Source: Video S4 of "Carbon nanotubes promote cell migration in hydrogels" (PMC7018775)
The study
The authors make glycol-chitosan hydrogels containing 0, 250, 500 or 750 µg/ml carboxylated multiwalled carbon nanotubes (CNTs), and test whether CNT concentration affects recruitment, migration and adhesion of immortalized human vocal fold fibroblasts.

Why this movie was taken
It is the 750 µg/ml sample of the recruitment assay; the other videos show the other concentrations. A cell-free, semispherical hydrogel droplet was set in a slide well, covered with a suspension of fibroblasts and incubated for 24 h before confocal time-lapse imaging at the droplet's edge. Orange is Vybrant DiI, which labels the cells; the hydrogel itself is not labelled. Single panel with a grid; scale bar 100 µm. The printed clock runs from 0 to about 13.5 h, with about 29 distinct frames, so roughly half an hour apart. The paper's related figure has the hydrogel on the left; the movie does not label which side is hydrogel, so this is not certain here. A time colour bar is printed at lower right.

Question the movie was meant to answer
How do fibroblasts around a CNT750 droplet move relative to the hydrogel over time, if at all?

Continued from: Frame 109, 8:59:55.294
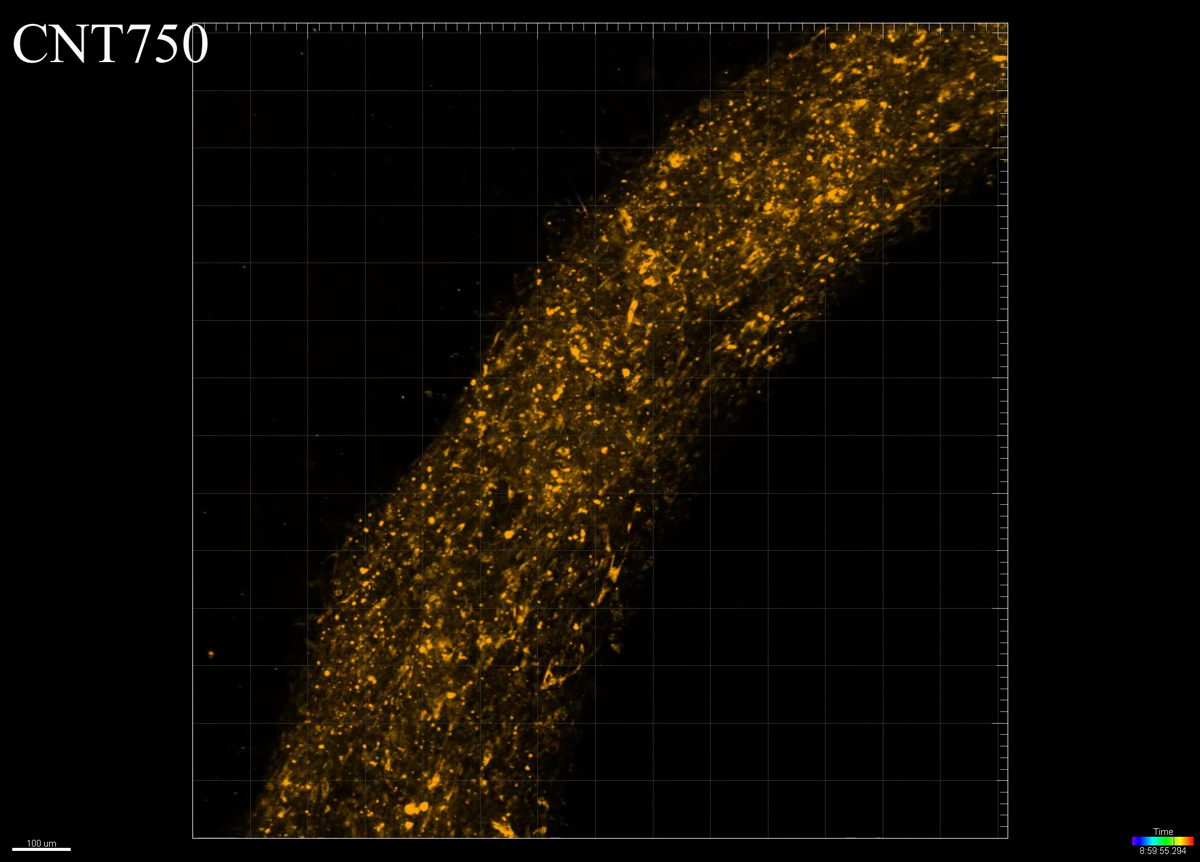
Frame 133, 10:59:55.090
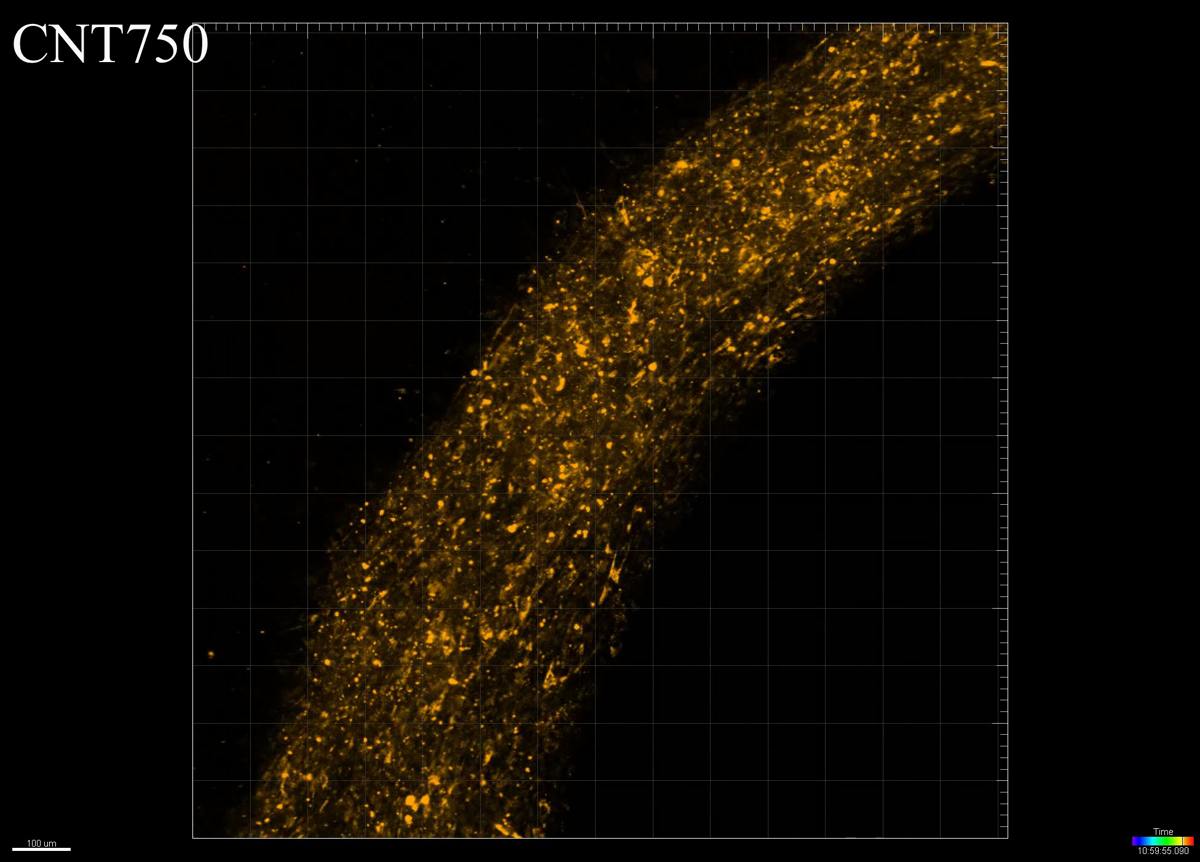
The fibroblast layer spreads outward more slowly, and its outer and middle cells now stream along the band. Outer cells gained only about 5–10 µm outward in the middle and lower stretches and none in the upper one. Cells in the lower two thirds also slid 10–20 µm along the arc toward its upper end, past inner-border cells that stayed put. Neighbours move together, so this is probably shear carried by shared contacts.

Inside the band, one compact bright cell moved about 45 µm toward the inner border, near 0.4 µm/min, while its neighbours travelled much less. It stayed rounded, and its brief elongated look came from passing an elongated neighbour that was left behind. Crawling over or between other cells fits, without a visible protrusion cycle. The nearby rod-shaped cell shortened without travelling.

The ring-outlined body beyond the middle margin kept its outward course, gaining about 45 µm at a steady 0.4 µm/min as it stretched out and then drew together. This is the clearest sign outside the band of a live, crawling cell; a fainter body farther up gained about 15 µm and stalled. The triangular cell at the inner border keeps its long process, over 100 µm, and stays put. No clear entry beyond that border, or recruitment, is shown.

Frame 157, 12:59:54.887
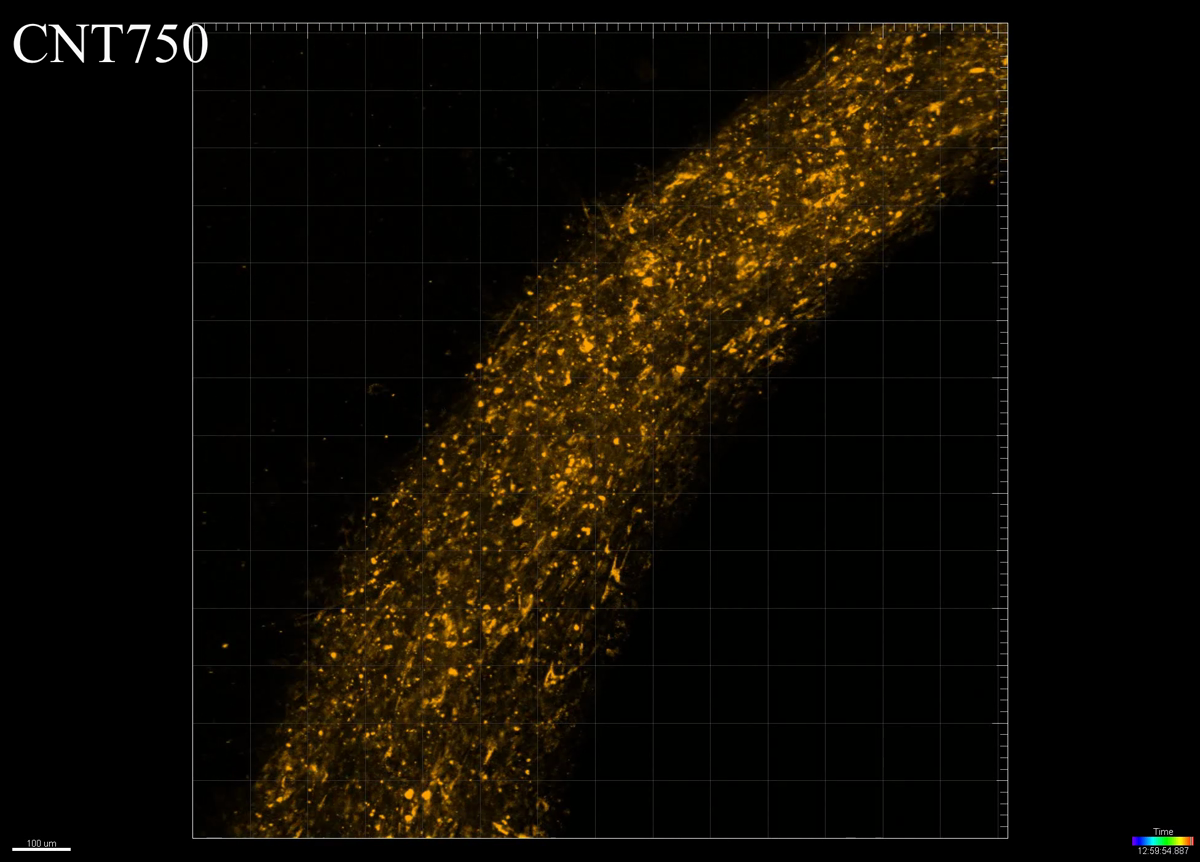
The fibroblast layer draws in slightly again while its cells keep streaming along the band. Cells of the outer upper stretch moved inward by about 10 µm, those farther down by 5–10 µm, and those in the lower two thirds also slid 10–20 µm toward the upper end. A bright cluster at the upper margin shifts about 20 µm inward, mostly in the first hour, then holds, and flattens along the edge. The slow spreading of earlier hours has therefore ended, probably because contractile pull again slightly exceeds outward crawling.

The compact bright cell near mid-band travels another 45–50 µm toward the inner border at about 0.4 µm/min. It moves in repeated steps past a stationary cluster, which strengthens the case for crawling.

Outside, the body beyond the middle margin continues outward at its previous pace, gaining nearly 50 µm and taking on a hooked outline. A speck farther up gains about 25 µm outward, while the isolated body creeps a similar distance toward the band. Other specks stay fixed, so these opposite movements are not drift, and the hooked body's changing outline favours a live cell.

Border cells keep their places, and neither entry into the empty region nor recruitment is evident.

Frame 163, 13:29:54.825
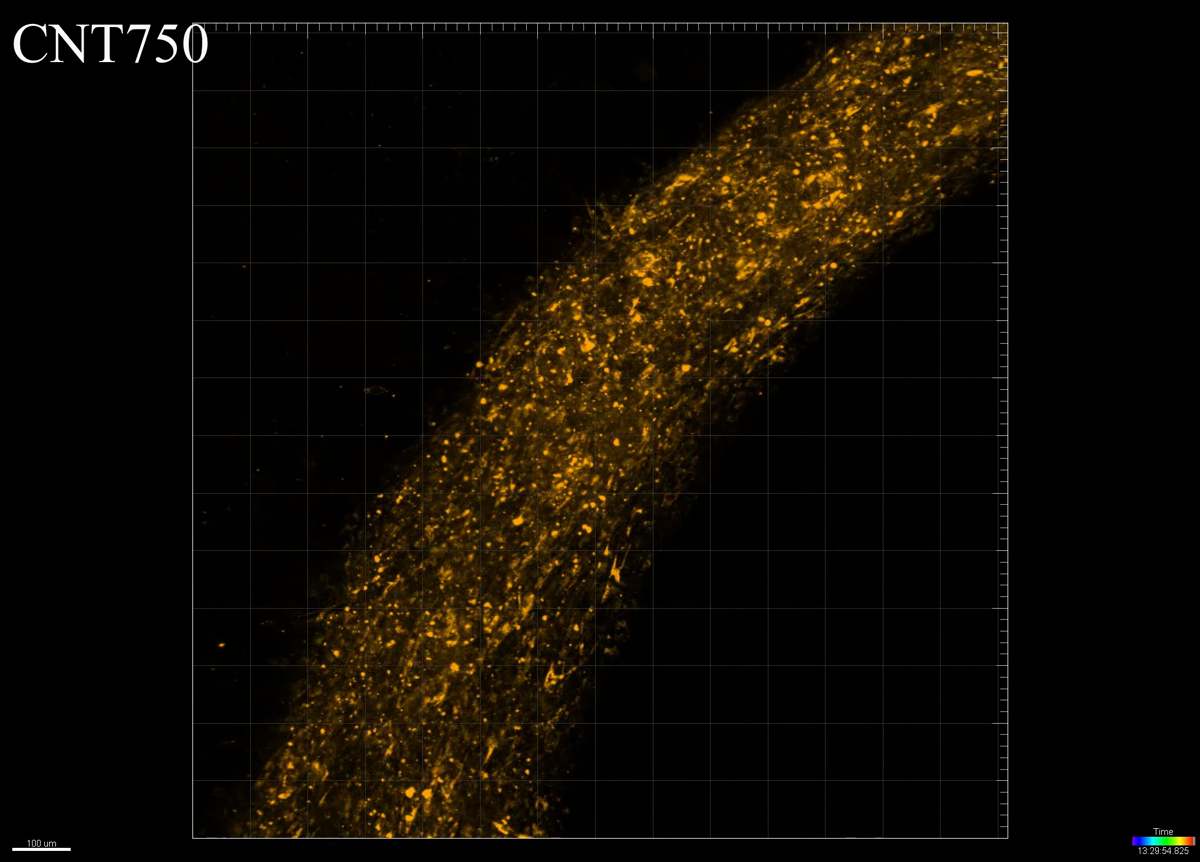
The outer part of the fibroblast layer goes on creeping inward and along the band, while cells along the inner border stay put. Along the lower outer margin cells move together by 5–10 µm in half an hour (0.2–0.3 µm/min), more toward the upper end of the arc than inward; upper margin cells move about 4–5 µm inward. Contractile pull or gel creep has therefore not quite ended, though the step is small.

The bright mid-band cell gains another 10 µm or so toward the inner border, keeping close to its previous pace, so its crawling appears sustained. Beyond the middle margin, the hooked body flattens into a lens-like outline with little net travel, consistent with a live cell changing shape. The isolated body steps back outward by about 6 µm, so its earlier approach was not sustained.

Across the recording, an abrupt collective retraction gives way to slower folding until about 4.5 h, then outward re-spreading until about 11 h, and finally a slight inward return with cells streaming along the band. No clear advance into the inner empty region appears. That region is probably the gel, but it is unlabelled, so recruitment into it remains unproven.

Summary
Vocal fold fibroblasts grip their surroundings through adhesions and pull with actomyosin, so a connected population can be moved by shared tension as well as by individual crawling. At 0 h they spread widely on one side of a curved, cell-free border. By about 0.5 h the population had collapsed toward that border into a dense band roughly 450–550 µm wide, at 8 µm/min or more, too fast for ordinary crawling. From 0.5 to about 4.5 h an outer strip folded in over the band at a steady 0.6 µm/min while border cells stayed put, and a crease closed; the lower end stopped by about 2.5 h. The layer then reversed. Until about 11 h its outer margin spread back outward by roughly 20–50 µm and became fringed with protrusions. In the last hours it drew in by some 10 µm at most of the outer edge, while cells streamed along the band. Single cells also crawled: one ring-outlined body moved outward and one compact cell moved toward the inner border, each at about 0.4 µm/min.

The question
The movie answers this partly. It clearly shows net movement toward the inner, cell-free border, most of it between 0 and 0.5 h, with slower folding at 1.5 and 3 h, until about 4.5 h. By 7 and 9 h the movement is outward. Cells at the inner border barely move, and none clearly crosses it by 13.5 h. The empty region bulges toward the cells along an arc of roughly 2 mm radius, here and in the companion recordings, so it is probably the droplet, though the gel is unlabelled. If so, the cells gathered at its edge as a retracting sheet and did not enter it. The companion recordings, including the nanotube-free gel, retract in the same first interval, so the collapse is not a nanotube effect. Later behaviour also differs without a simple dose order: the band re-widens with no nanotubes and at 750 µg/ml, but keeps narrowing at 250 and 500. One field per dose cannot establish directed recruitment or a nanotube effect.

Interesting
1. The abrupt collapse suggests that a pre-stressed layer lost its outer adhesion, and its occurrence at every dose points to a shared trigger such as handling. Dense fibroblast sheets elsewhere peel in 5–25 minutes, can be triggered by shaking or a medium change, and shrink even when Rho kinase or actin remodelling is blocked (PMC13274700). I am confident that the layer moved collectively, less so about the trigger. Beads in the gel, imaging every minute from before the dish is moved, and an undisturbed dish would test it; myosin inhibition alone might not.

2. After about 4.5 h the retracted edge re-spreads with fringed protrusions, then returns slightly. I am confident of the reversal, because tracked cells and the margin agree and specks outside stay fixed. Whether crawling or relaxing tension drives it is unclear; an actin reporter and traction measurements would tell.

3. Individual motility persists without a shared direction. Confidence is high for the compact mid-band cell and good for the ring-outlined outer body, lower for small specks that may be debris. A border cell also grew a process over 100 µm long without advancing. Nuclear tracking with an actin reporter, in several fields per dose, would show whether cells ever enter the gel.

